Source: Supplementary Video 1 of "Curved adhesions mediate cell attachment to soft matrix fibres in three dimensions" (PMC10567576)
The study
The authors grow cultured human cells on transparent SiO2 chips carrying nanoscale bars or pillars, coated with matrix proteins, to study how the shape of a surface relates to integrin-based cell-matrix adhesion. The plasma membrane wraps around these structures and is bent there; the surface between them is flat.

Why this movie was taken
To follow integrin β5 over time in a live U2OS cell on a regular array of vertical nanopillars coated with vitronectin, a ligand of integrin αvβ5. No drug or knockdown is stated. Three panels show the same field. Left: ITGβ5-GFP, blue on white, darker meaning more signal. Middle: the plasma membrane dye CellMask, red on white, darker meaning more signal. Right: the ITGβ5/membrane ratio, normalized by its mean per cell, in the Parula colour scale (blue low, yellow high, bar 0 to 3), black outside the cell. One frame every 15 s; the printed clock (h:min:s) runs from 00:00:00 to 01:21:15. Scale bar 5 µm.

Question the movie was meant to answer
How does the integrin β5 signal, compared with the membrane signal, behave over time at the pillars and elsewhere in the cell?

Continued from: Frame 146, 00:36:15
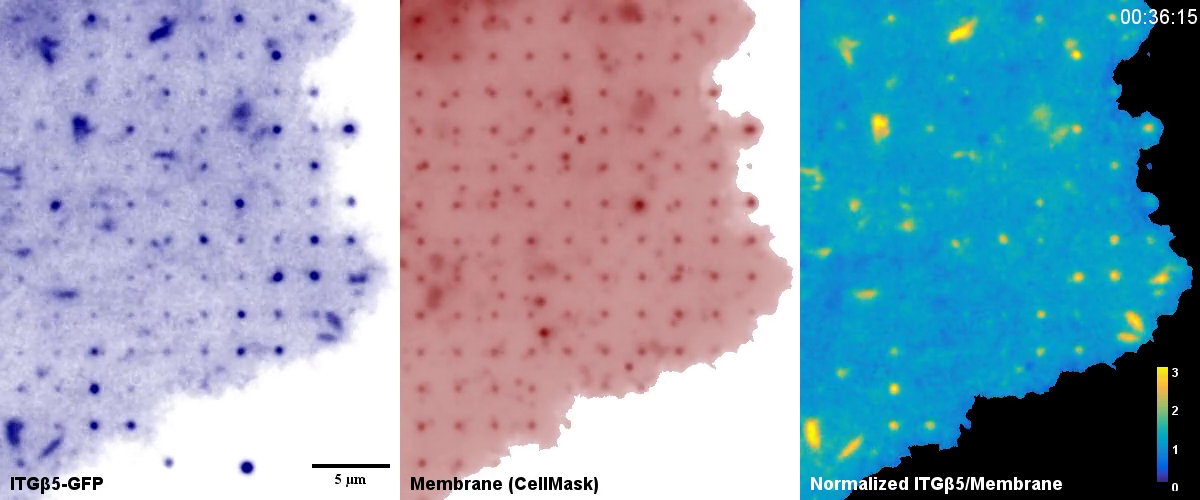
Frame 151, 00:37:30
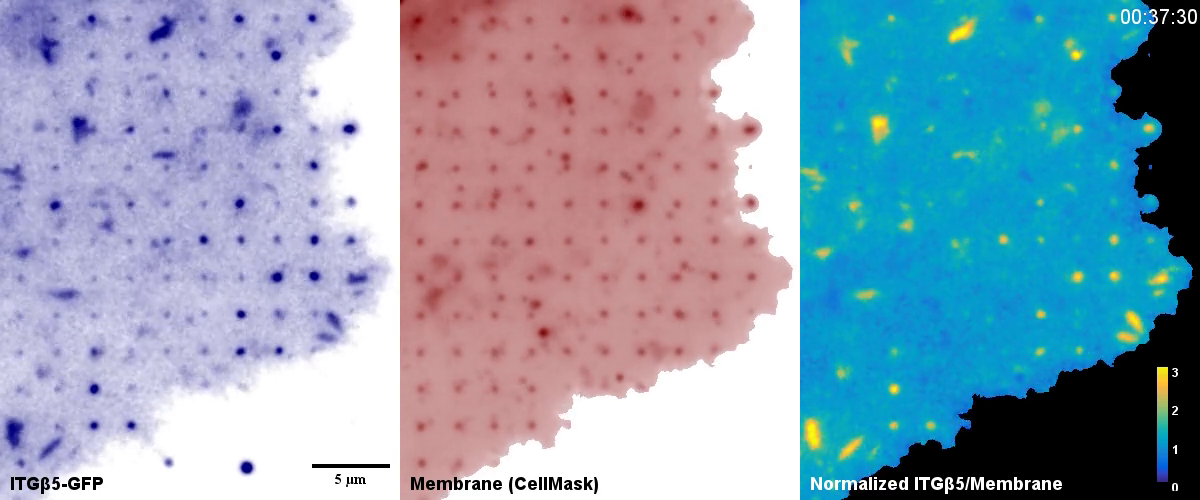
The cell holds its β5 adhesions essentially unchanged over these 75 s. The strong pillars near the tip stay near their earlier ratios, and the paired elongated patches and the recently lengthened patch keep their positions and shapes, so that extension has lasted beyond the protrusion that preceded it. Slight changes in the fainter, irregular β5 patches deeper in the cell are no larger than frame-to-frame flicker.

Along the side margin, membrane around one β5-poor edge pillar stands out as a rounded cap on a narrower neck, and a tiny separate remnant persists on the next pillar with a below-average ratio. The β5-GFP edge between them does not change, so this shows extra wrapped membrane standing above a thin lamella, not movement of the edge.

Deeper inside, a small CellMask punctum travels roughly 4 µm through the pillar array toward a strongly enriched pillar, without a matching β5 spot, consistent with endosome traffic beside stationary adhesions.

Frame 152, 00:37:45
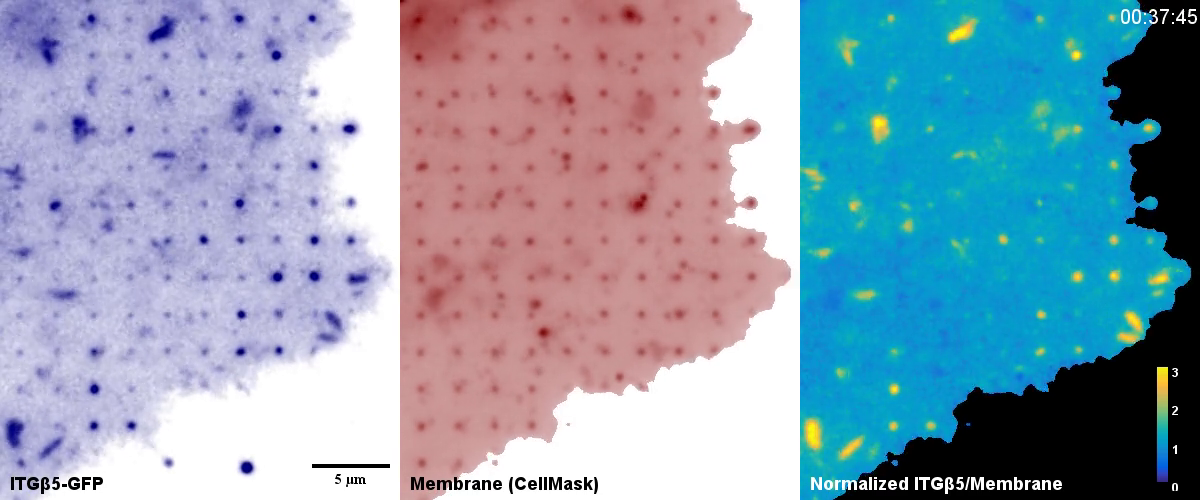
The cell's β5 clusters stay put as a small endosome-like punctum reaches one of them. In 15 s the CellMask punctum seen approaching jumps nearly 2 µm onto a strong pillar, in the same row as the lower necked side pillar, making the CellMask signal there brighter and elongated. The pillar's ratio dips from about 1.9 to 1.6, but its ITGβ5-GFP spot stays dark. The dip therefore most likely reflects added membrane signal, not β5 release. CellMask was already unusually strong at this pillar, where a broad dye-rich body has been parked, so its ratio was low for a pillar with so much β5.

The other β5-rich pillars and the elongated patches keep their ratios.

The CellMask outline draws in along the side and lower margins at the same moment, narrowing necks and cutting off a tiny remnant at a lower-margin pillar. β5-GFP still fills the strip that was lost and the tip does not move, so this is a shift of the mask over thin lamella, not retraction. The remnant's below-average ratio fits residual wrapped membrane, not strong β5 anchoring, keeping it inside the outline.

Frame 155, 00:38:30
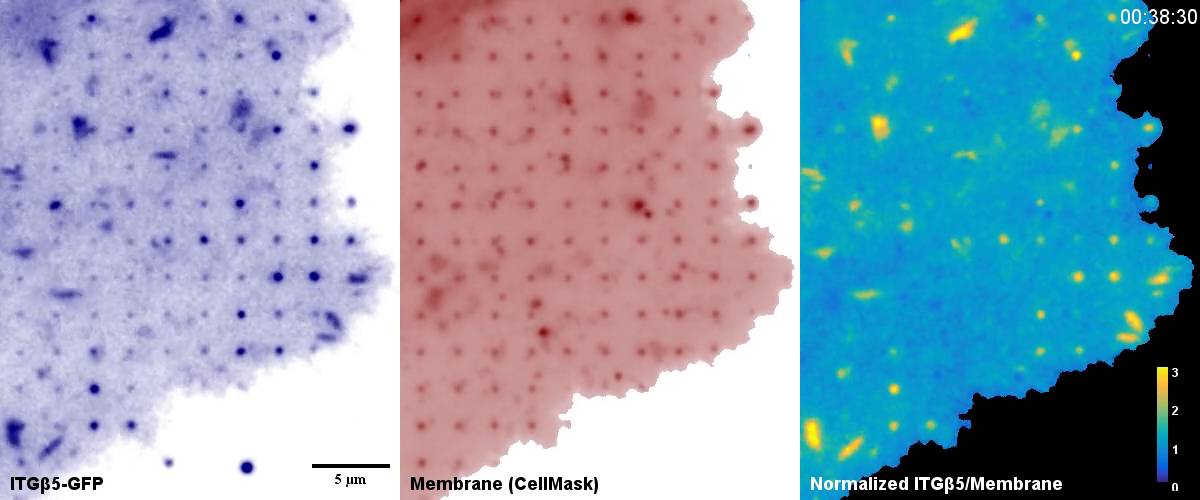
The cell uncovers its β5-rich pillar as a membrane punctum moves aside, supporting the earlier view that the ratio dip was not β5 release. The elongated CellMask signal resolves into the signal on the pillar and a separate punctum roughly 0.8 µm away. As they part, the pillar's ratio returns to about 1.9, its level before the punctum arrived, while ITGβ5-GFP stays dark throughout. A small below-average ratio spot now sits where the punctum lies, so this is probably a β5-poor endosome that had overlapped the pillar. CellMask on the pillar itself remains about twice that of its neighbours, so the broad dye-rich body still lies over it and holds its ratio down.

The outline fills in again around the uppermost side knob and at the lower-margin remnant, while the cap on the lower side pillar looks cut off. β5-GFP along the margin is unchanged, so these shapes follow the mask over thin lamella. Strong pillar clusters near the tip and the elongated patches hold, so β5 retention continues undisturbed by the passing punctum.

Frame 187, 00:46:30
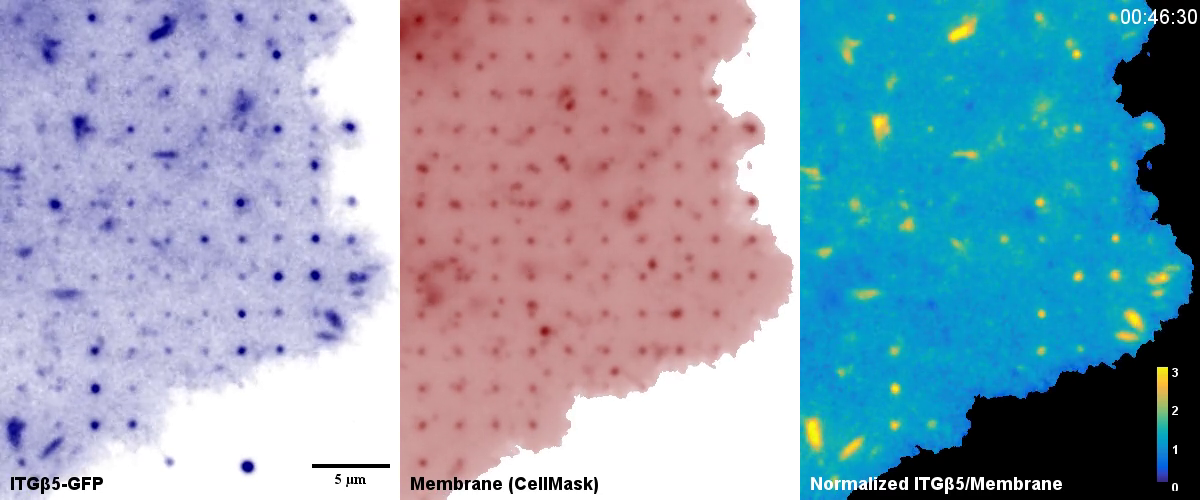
The cell enlarges its flat β5 adhesions at the tip while most pillar clusters persist. The patch just behind the tip margin keeps its core and gains β5. From about 43:45 a thin β5-rich streak becomes distinct on its margin side and stays through 46:30, stretching the adhesion from about 1.7 to 2.2 µm, with a small separate piece beneath it. It probably grew fresh matrix contacts along the advancing side. The paired patches beside it hold.

The pillar overlapped by dye-rich membrane regains a ratio near 2.4–2.5 by about 42:30, because the broad CellMask body slides off it at about 40–42 minutes while its β5-GFP spot changes little. β5 had stayed there under the added membrane.

Elsewhere, exchange continues pillar by pillar. The deeper pillar that gained before 26:00 rises again, from about 1.7 to just above 2. Losses are modest: a pillar in the row above the strongest pair falls from about 2.3 to 2.0, the upper edge pillar on the side from about 2.4 to 2.1, and a lower-margin pillar from about 2.1 to 1.8, none emptied.

The side and lower necks rejoin the outline by about 41:15, as expected if only the mask over thin membrane had shifted.

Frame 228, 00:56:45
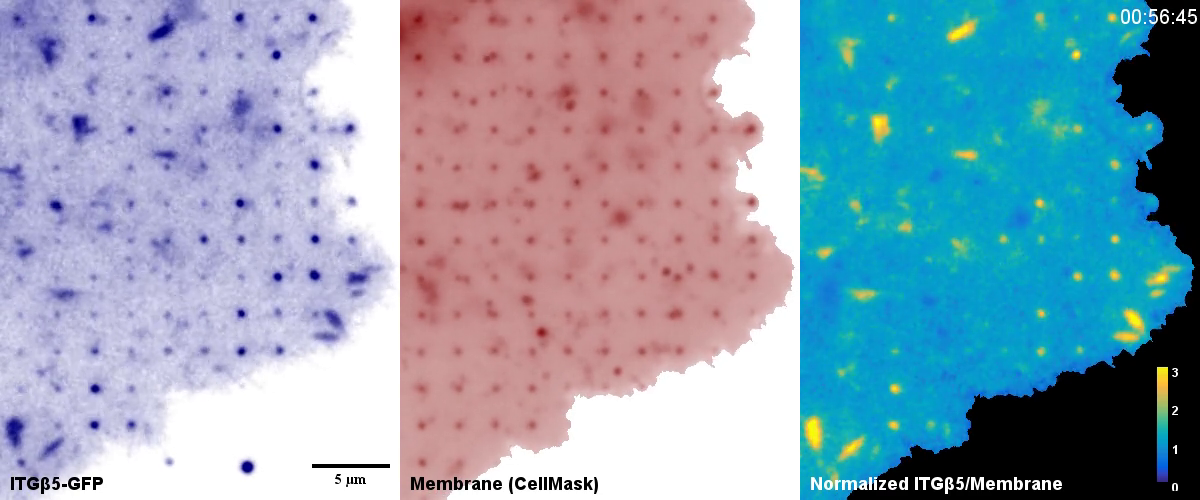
The cell goes on building its adhesion at the tip while a deeper pillar gives up β5. The core behind the tip margin and its marginal streak both gain β5, joining into a nearly continuous streak of about 2.4 µm that is richest at 56:45, though a small lower piece stays separate. ITGβ5-GFP darkens there while the margin barely moves, and the paired patches enlarge by about a fifth, so these look like maturing flat adhesions. Actin-linked reinforcement is probable but unseen. Near the lower margin, a faint new β5 streak appears on flat membrane about 1 µm from an enriched pillar by about 53:30.

The deeper pillar that had risen to about 2 stays there until about 51:00, then declines to about 1.7 by 56:45 with a smaller ITGβ5-GFP spot. CellMask still marks its wrapped membrane, and the strongly enriched pillar beside it holds. Bent membrane there seems to support reversible β5 retention lasting tens of minutes, perhaps because ligand or adaptor binding is limiting. The upper edge pillar on the side also slips below 2. Most strong pillars near the tip persist.

A broad CellMask-rich, β5-poor spot, probably an endosome, stays nearly parked.

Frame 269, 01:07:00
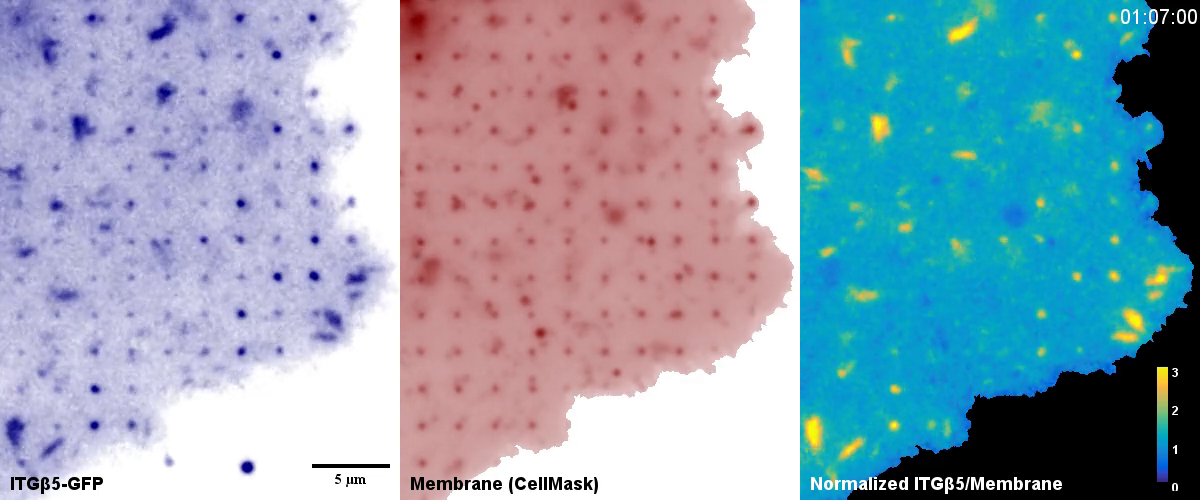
The cell gathers β5 at a membrane-rich site deeper inside, while its flat tip adhesions keep growing and most strongly enriched pillars hold. Around one pillar position in the upper interior, ITGβ5-GFP darkens into a broad, irregular spot, clear by 01:00:15 and still present at 01:07:00. CellMask is also strong and clumped there, so the ratio rises only modestly, to about 2 at most: some of the β5 signal comes with extra membrane. A β5-carrying membrane compartment or local membrane folds near the pillar could produce this, though a new adhesion forming beneath them is possible too.

Near the lower margin, the faint β5 streak beside a modestly enriched pillar becomes distinct by about 01:00:15 and lengthens to about 1.2 µm. It is probably a new flat-membrane adhesion. Another lower-margin pillar weakens, from about 1.85 to 1.6, without losing its membrane.

The tip adhesion thickens and gains about a third in β5 over this interval, reaching about 2.7 µm, and the paired patches gain more slowly, with the margin almost still. Continued β5 recruitment on flat membrane without protrusion fits adhesion maturation. The broad endosome-like spot stays nearly parked and β5-poor.

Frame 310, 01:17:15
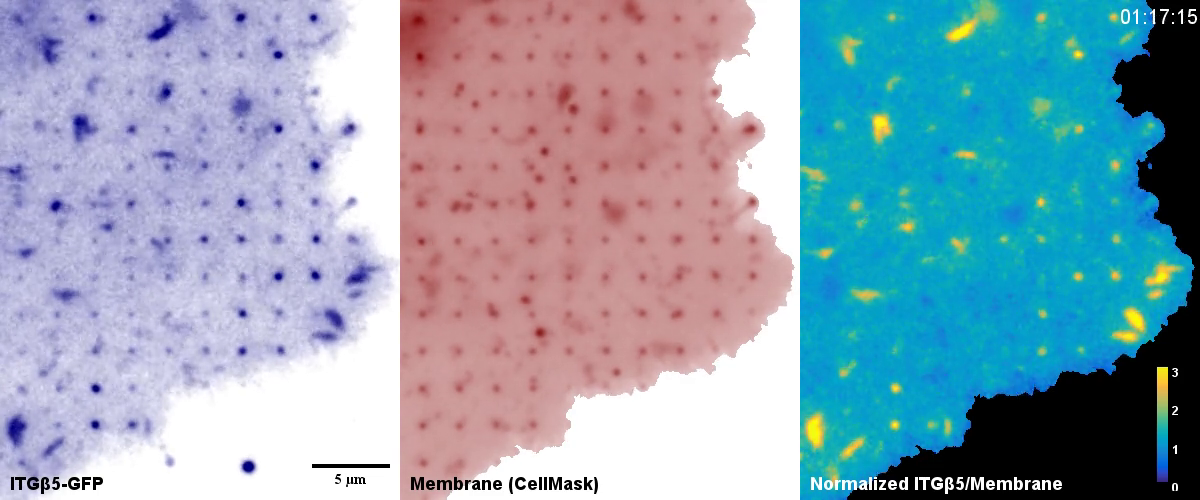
The cell keeps nearly all its β5 adhesions, and goes on enlarging the flat ones, while a membrane vesicle passes among them. Near the middle of the protrusion, a CellMask-rich, β5-poor punctum sits beside a modestly enriched pillar until about 01:09:30. It then moves to the next pillar, about 2.4 µm away, overlies it at 01:10:30 and continues past. The first pillar's ratio rises towards 2, while the second dips briefly and recovers by 01:12:00. This is probably an endosome travelling past stationary clusters, not triggering β5 release.

Adhesions still adjust singly. Two pillars flanking the strongest pair, one row above and one below, decline from about 2.3 and 2.2 to about 2.0, but their β5 spots remain. On flat membrane, the tip adhesion gains further β5. The lower-margin streak beside a modestly enriched pillar lengthens to about 1.5 µm and becomes richer, without a comparable CellMask spot, which favours a small adhesion growing on vitronectin. High in the cell, the faint β5 extension at the outer end of an elongated patch, already present at 01:07:00, strengthens, perhaps an adhesion growing into new contacts. The membrane-rich interior site keeps its modest enrichment.

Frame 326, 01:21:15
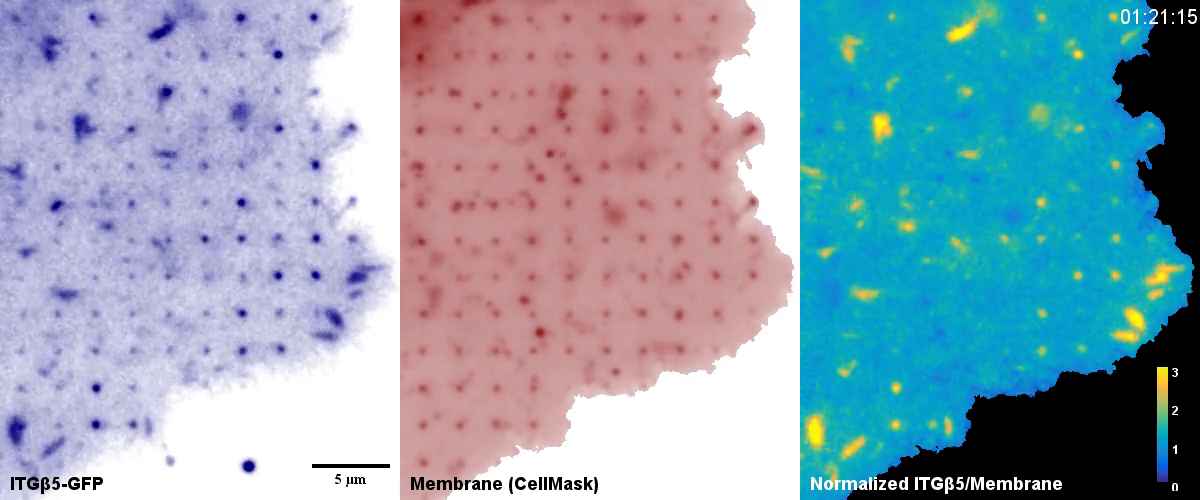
The cell ends the recording with its β5 adhesions almost unchanged over these four minutes. The strong pillars near the tip stay enriched, and the tip patches keep their shapes with only slight further gain. Near the lower margin, the streak roughly 1 µm from a modestly enriched pillar keeps its length of about 1.5 µm and becomes slightly richer in β5. This supports a small, stable flat-membrane adhesion. The extension on the elongated patch high in the cell also persists, and the membrane-rich interior site rises to just above 2.

One strong β5-GFP spot still sits well outside the cell outline, slightly off its nearest pillar site and unchanged since the start. Such constancy fits immobile material left on the chip better than living membrane, though its origin is not shown.

Over the movie, 11 of the 19 pillars enriched at the start never fell below about 1.9, while others lost β5 and a few gained it, each on its own schedule. Wrapping therefore permits durable β5 clusters but does not guarantee them, and ligand or adaptor binding is probably also needed. Flat adhesions followed a different course: those at the tip grew almost throughout.

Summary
This U2OS cell holds vitronectin through αvβ5, both where its membrane wraps pillars and at elongated patches on flat membrane, probably focal adhesions. CellMask marks most pillars, but at 00:00:00 only about 19 of roughly 100 are clearly β5-enriched, at ratios of about 2–3. Eleven of these never fall below about 1.9 in 81 minutes, while dye-bearing vesicles pass by. The apparent 15 s edge withdrawals are mostly the mask shifting over thin membrane, because the unmasked β5-GFP edge stays put; the lamella on the side margin does thin between about 00:08:30 and 00:14:00.

β5 changes pillar by pillar. One margin pillar falls from about 2.4 to 1.5 by 00:15:00. The inner neighbour of the strongest margin pillar climbs from about 1.1 at the start to 2.7 by 00:21:30 and keeps most of it. A deeper pillar gains by 00:26:00, peaks near 2 at about 00:46:00 and declines slowly after 00:51:00. On average, the initially enriched pillars fall from 2.44 to about 2.1 by 00:36:00 and then level off.

Flat tip adhesions grow almost continuously from about 00:20:00, more than doubling their β5-GFP by the end; a new lower-margin streak appears near 00:53:30 and reaches about 1.5 µm.

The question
The movie answers partly. At a subset of pillars, β5 exceeds what extra membrane explains, and many sites remain enriched at 01:21:15. These clusters are long-lived but not fixed: β5 rises at 00:17:30 and is lost at 00:12:30 while CellMask persists. A ratio fall need not mean β5 loss: from about 00:10:00 to 00:41:00 a dye-rich body covers one strong pillar and lowers its ratio, which recovers when the body leaves. Many wrapped pillars stay near 1, so curvature alone is insufficient. Elsewhere, diffuse β5 tracks membrane, while flat patches are also enriched, durable and growing. αvβ5 is known from both focal adhesions and flat clathrin lattices [PMC9234671]. This one cell cannot show whether curvature favours β5, nor whether pillar clusters differ from those two. Persistence of a spot does not show that individual receptors stay.

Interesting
1. Neighbouring wrapped pillars differ in β5 and change independently. Uneven vitronectin, wrapping or adaptor supply could explain this. The heterogeneity is certain, its cause unknown. A companion film of this study supports looking at adaptors: pillars with more β5 also carry more FCHo2, a membrane-bending endocytic protein, at its start and at 22 minutes. Test with fluorescent vitronectin, tagged FCHo2 and FRAP in the same cell, mapping coating against β5 per pillar.

2. Several pillars near the tip lose β5 while flat tip adhesions enlarge; the outermost strong pillar drops from about 2.7 to 1.7 between 00:13:00 and 00:36:00. Competition for a limited receptor pool is possible, as are independent maturation, changed wrapping or uneven bleaching. I am sure of both trends and unsure of any link: the average pillar loss ends near 00:36:00, yet flat growth continues. Test by photoconverting β5 at pillars and measuring many cells, with bleaching controls.

3. A strong β5-GFP spot outside the cell outline stays constant throughout, about 0.4 µm off its pillar site, while a fainter one on a nearby pillar dims by the end. This could be material left by an earlier retraction, fluorescent debris, or membrane too thin for the mask. Persistence of the strong spot is clear, its origin is not. Test with electron microscopy or a sensitive membrane marker, filming retraction from its start.

